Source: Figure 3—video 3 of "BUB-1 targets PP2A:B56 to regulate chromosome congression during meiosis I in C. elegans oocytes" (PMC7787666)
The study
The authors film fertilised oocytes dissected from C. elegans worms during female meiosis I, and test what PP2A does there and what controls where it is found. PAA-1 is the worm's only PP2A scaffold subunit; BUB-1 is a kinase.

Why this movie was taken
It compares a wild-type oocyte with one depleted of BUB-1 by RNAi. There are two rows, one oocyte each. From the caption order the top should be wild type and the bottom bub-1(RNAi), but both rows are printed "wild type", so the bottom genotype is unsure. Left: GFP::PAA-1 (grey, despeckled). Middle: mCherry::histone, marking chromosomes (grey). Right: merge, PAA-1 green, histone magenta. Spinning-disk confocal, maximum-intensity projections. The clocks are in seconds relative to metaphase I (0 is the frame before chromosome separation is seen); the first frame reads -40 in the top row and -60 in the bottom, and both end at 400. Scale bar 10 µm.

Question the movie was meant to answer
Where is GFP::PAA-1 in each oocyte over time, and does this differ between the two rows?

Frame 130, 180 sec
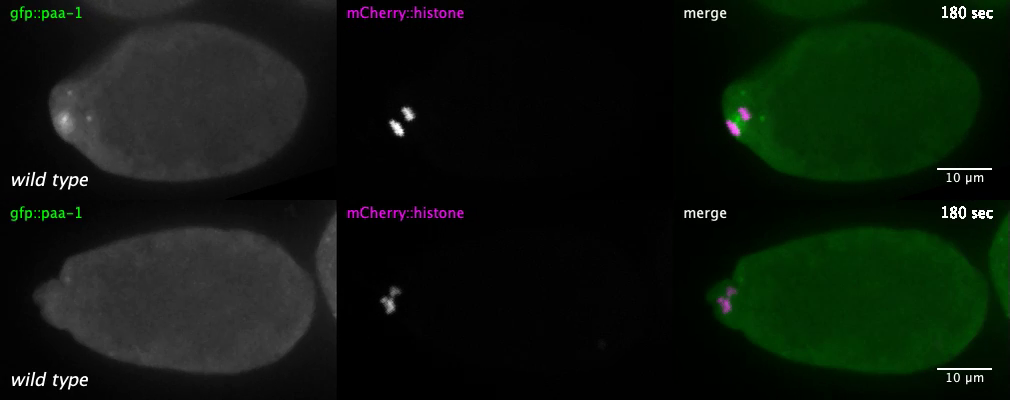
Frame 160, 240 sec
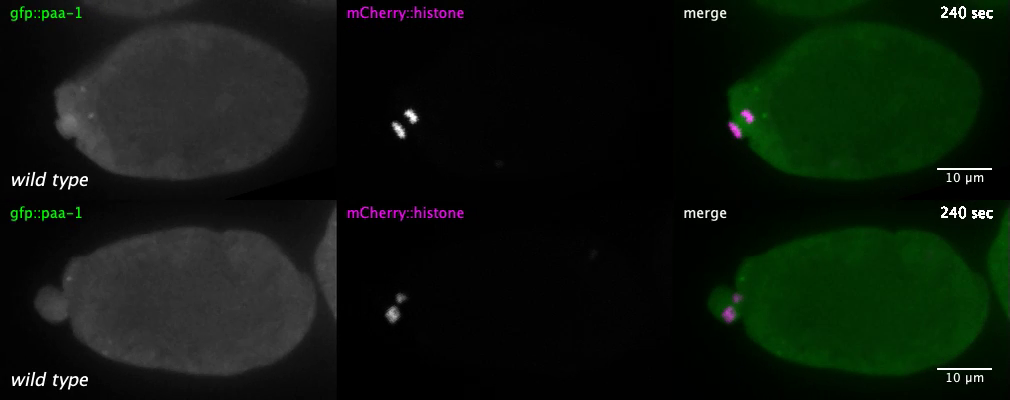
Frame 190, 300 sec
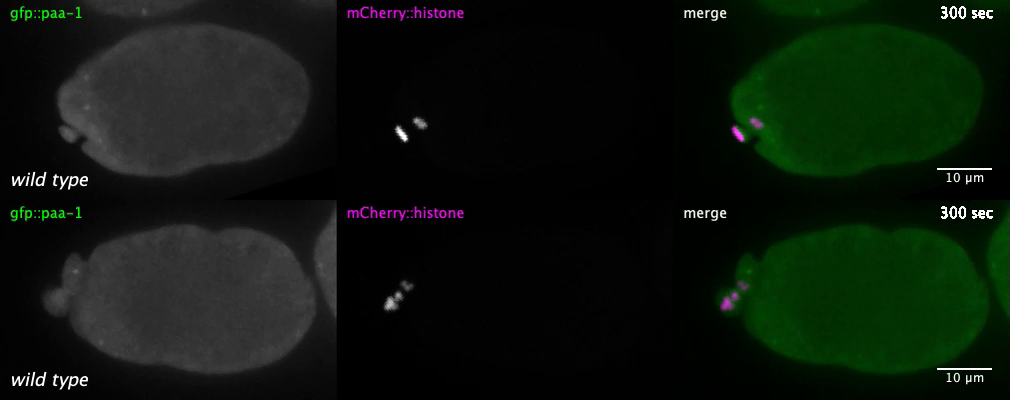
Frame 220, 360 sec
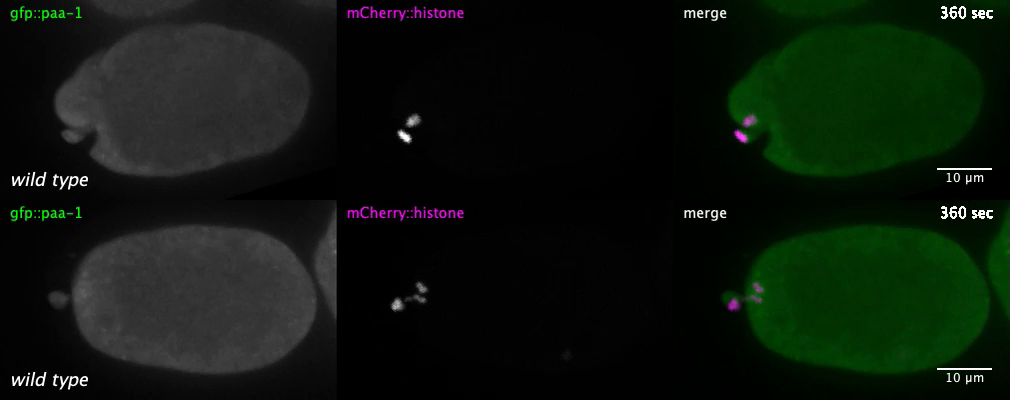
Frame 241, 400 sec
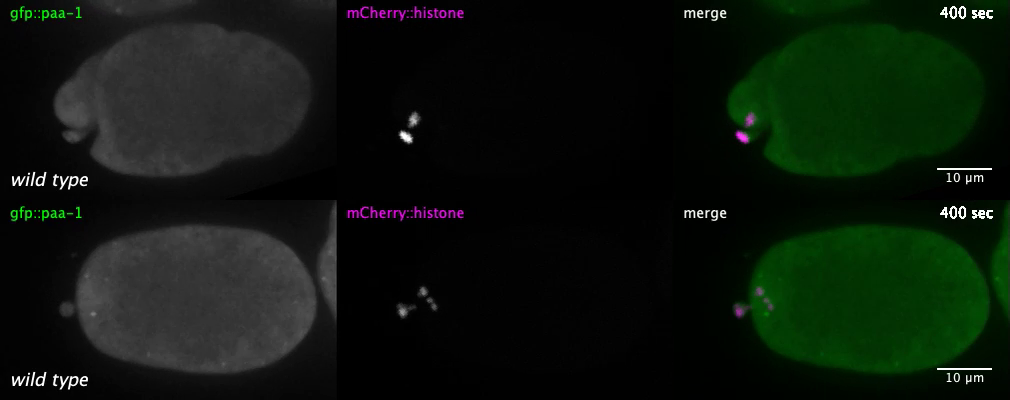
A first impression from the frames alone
Chromatin already inside the extrusion bulge ends up back in the oocyte. At 320 sec several chromatin pieces sit inside the bulge. At 340 sec they line up through a cone, and by 360 sec only the large mass lies in a small polar body while smaller pieces are in the oocyte. The final neck thus formed nearer the tip than the earlier bulge base. Which chromosomes are kept was decided late by where the cortex narrowed, at least in this oocyte, which may be a late partial rescue of chromosome retention or an accident producing the wrong number (inference).

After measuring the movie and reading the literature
Late-separating chromosomes slip back from a forming polar body
In one of two worm eggs depleted of BUB-1 in which this could be tested clearly against one that did not do it, some chromosomes at or inside the bud that would be discarded separated late and ended up back in the egg, leaving a roughly even split.

What cannot be settled comes first. This is one oocyte, in projection, without a membrane, ring or tubulin marker, so the cause of the movement is untested. Of the other two bub-1(RNAi) oocytes that could be tested, neither repeats it clearly: in Figure 3-video 1 the uneven split stays uneven, and in Figure 3-video 2 a bridge in the neck joins the inner mass without a matching fall in outer share. Figure 3-video 4 shows no cell outline. The wild-type oocyte shows no return.

The bottom row is bub-1(RNAi): Figure 3E shows a matching oocyte under that label at the same times.

The core event is seen. From 180 to 260 s the outer group, at or in a bulge at the cell tip, holds 0.74-0.77 of the histone signal. At 280-300 s a piece leaves it. At 340 s chromatin lies in a line through a cone, one middle piece 1.3 µm beyond the extrapolated cell outline. At 360 s everything but the tip mass and a thread is in the oocyte, and the outer share is 0.49. Roughly a quarter of the signal changed side.

Several measurements weaken it. At 280-320 s the middle peak lies on the outline, not clearly outside. The share outside at 320 s ranges from 0.35 to 0.86 with the outline chosen. The wild-type oocyte, which should read 0.50, reads 0.50-0.65, so 'three to one' is approximate. A thread remains at 400 s, so scission is not shown.

The first reader's cause is not favoured. The array lengthens from 5.45 to 7.27 µm between 260 and 320 s while the bulge is 5-6 µm wide; the 1.3 µm neck is first seen at 360 s. Pieces parted before the cortex narrowed. A neck nearer the tip cannot be separated from a bulge draining through its base. Late separation of lagging chromosomes, perhaps helped by backflow, fits best; that is inference.

The source paper mentions lagging chromosomes with extrusion after BUB-1 depletion, and its panel stops at 220 s. Cortes 2015 is the nearest known work: the ring closes at 59% of spindle length when a lagging chromosome goes to the embryo, and 2 of 10 univalents slipped out of the septin tube. Here the neck reads 60% at 360 s, but 67% and 72% later. What is left as new is one bub-1(RNAi) example with a wide bulge and more chromatin. Membrane marking with 4D tracking in many such oocytes would decide whether it is common and whether it corrects chromosome number.

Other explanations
1. Passive return: bulge reabsorbed as the oocyte rounds up, cytoplasm carrying loose pieces back. For: bulge area falls 686 to 269 px at 320-360 s. Against: pieces part at 280-300 s, before most of that loss, though area had already eased from 769 (240 s) to about 560-580 px. May act together with the main explanation. About 17% alone.
2. The cortex chose which pieces stay (first reader). For: the neck ends between tip mass and small pieces. Against: those sets were already apart, and the neck closes at the cell surface; a neck moving toward the tip cannot be told from a bulge draining through a fixed base without a membrane marker. About 8%.
3. Projection: small pieces lay above or below the base. For: peaks on the outline at 280-320 s; share outside depends on outline. Against: at 340 s a piece lies 1.3 µm beyond the outline, where the bulge is the only GFP-filled cytoplasm, and the outer mass it came from was outside at 240-280 s. About 9%.
4. Registration artefact (StackReg): pieces and bulge move relative to each other. About 1%.

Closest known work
PMC4412107 (Cortes 2015, opened), nearest. Same: C. elegans anaphase I lagging chromosomes that end in the embryo; ring closing at 59% instead of 50%; 2 of 10 septin-labelled cases where a univalent slipped out of the septin tube into the embryo. Differs: him-8 univalents, narrow tube, no BUB-1 depletion. Left as new: only a bub-1(RNAi) example with a wide bulge and about a quarter of the signal moving, n = 1.
PMC7571700 (Schlientz and Bowerman 2020, opened). In 3 of 11 oocytes of one spindle-mutant class (Fig 3I) furrows pinched, then regressed and released chromosomes into the oocyte. Differs: extrusion fails; here a small polar body remains.
PMC10329006 (Nat Commun 2023, opened). KNL-1 depletion gives lagging chromosomes that eventually segregate properly or mis-segregate. Differs: position relative to a bulge not given in passages read.
PMC10156168 (eLife 2023, opened). Scores lagging resolved before extrusion as mild, unequal masses as severe. No return from a bulge in passages read.
PMC10569601 (opened). Ring collapse and regression with failed extrusion.
PMC7787666: source paper.

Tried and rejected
Share of histone outside a disc-opened outline as sole measure: rejected, since the 320 s value depends on threshold and disc. Neck position at 320-340 s: not used; no waist exists and the minimum falls at the edge of the search window. Frame-splice check: only 10-frame holds. General late correction in bub-1(RNAi): not supported, 0 of 2 others. Chromosome counting: not possible in projection. Not run: piece distances under all nine outlines, and a chord drawn across the bulge mouth; these would narrow the 320 s uncertainty. Searches for the same event with bub-1 found none, limited to titles and abstracts.

